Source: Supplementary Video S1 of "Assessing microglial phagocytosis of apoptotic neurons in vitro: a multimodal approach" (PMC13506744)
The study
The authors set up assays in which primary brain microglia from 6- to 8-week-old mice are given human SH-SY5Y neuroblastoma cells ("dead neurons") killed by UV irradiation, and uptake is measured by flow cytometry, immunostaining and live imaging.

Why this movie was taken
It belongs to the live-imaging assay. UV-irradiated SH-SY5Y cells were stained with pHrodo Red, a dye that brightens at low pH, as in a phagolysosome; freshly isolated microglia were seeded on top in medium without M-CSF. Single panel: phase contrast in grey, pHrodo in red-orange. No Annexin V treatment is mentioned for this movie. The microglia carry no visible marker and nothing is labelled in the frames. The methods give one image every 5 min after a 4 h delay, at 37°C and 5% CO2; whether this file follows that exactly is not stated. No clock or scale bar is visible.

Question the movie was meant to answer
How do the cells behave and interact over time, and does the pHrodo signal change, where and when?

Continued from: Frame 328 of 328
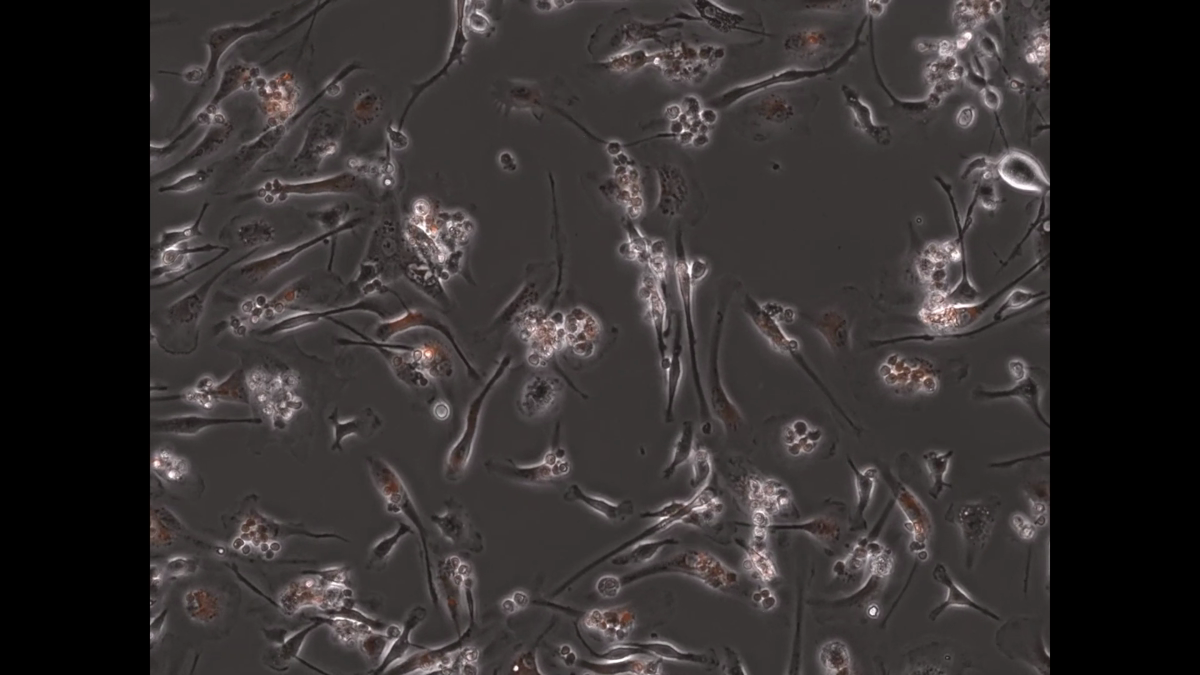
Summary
Microglia-like phagocytes bind UV-killed SH-SY5Y cells, and some prey material reaches acidic compartments where pHrodo brightens, probably phagosomes maturing through V-ATPase and lysosome fusion. At the stated but unconfirmed 5 min per frame, the movie spans about 27 h. At frame 1, many round bodies lie alone or touch adherent cells, and pHrodo is faint. Contractile processes and drift then gather them into clusters. Signal is first convincing in one prey-laden cell by frame 11 (about 50 min), climbs steeply to frame 33 (2.7 h) and more slowly to about frame 60 (5 h). It then stays roughly level to about frame 210 (17 h), with a small second rise near frames 170–200, and falls by about a quarter by frame 280 (23 h); the brightest areas shrink by about two-thirds between frames 64 and 328. Phagocytes stay active throughout. They leave prey, revisit it and swap partners while cargo moves with their bodies, most clearly by frame 207. By frame 328 many cells are long and slender, and many clustered bodies are still dim. Engulfment itself is never resolved.

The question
Largely. Behaviour is clear: cells gather prey (frames 4–33), repeatedly make and break contacts (83–139) and depart from clusters (171–301). pHrodo changes in three phases, a rise, a plateau and a late decline, and starts at different times in different cells. Isolated round bodies stay mostly dark, and signal travels with living cells at frames 171–207, which supports internal, acidified cargo. The movie does not show cup closure, separate bound from enclosed prey in clusters, or confirm which cells are microglia. Totals come from a compressed overlay, so they show trends, not pH. A single-pKa dye cannot separate uptake from acidification, and microglial pHrodo signal falls after hours in other work, attributed to complete digestion (PMC11024195). Here digestion, dilution as cells spread, departure from the field and bleaching all remain possible.

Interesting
At frames 62–63 one corpse-sized pHrodo-bright body separates from its cluster in a single step, moves to a neighbouring group by about frame 73 and keeps most of its brightness to frame 116. The event is certain; its identity is not. Enclosure in a small phagocyte would explain why it stays acidic. A microglial membrane label would decide whether acidified cargo, or a whole cell, changed hands.

Many clustered bodies stay dim through frame 328 despite repeated visits. Phagocytes may be saturated, or these bodies may lack eat-me signals, have lost dye or be living cells. Annexin V and viability staining, a pH-independent dye and fresh prey added late would separate these.

Adherent cells become longer and more slender, strikingly by frame 207. The companion phase-contrast movie shows the same shift, so pHrodo is probably not its cause. Recovery from isolation, absence of M-CSF or spreading of non-microglial cells could be. Cultures without prey or with M-CSF, stained afterwards for IBA1 and other glial markers, would test it.

One right-hand group of bodies keeps pHrodo after neighbouring cells leave it (by frames 83 and 268). Thin veils around it at frames 246–257 point to a hidden phagocyte, but corpses might acidify themselves; moderate confidence. Image prey alone, use confocal stacks, and add bafilomycin or cytochalasin D.

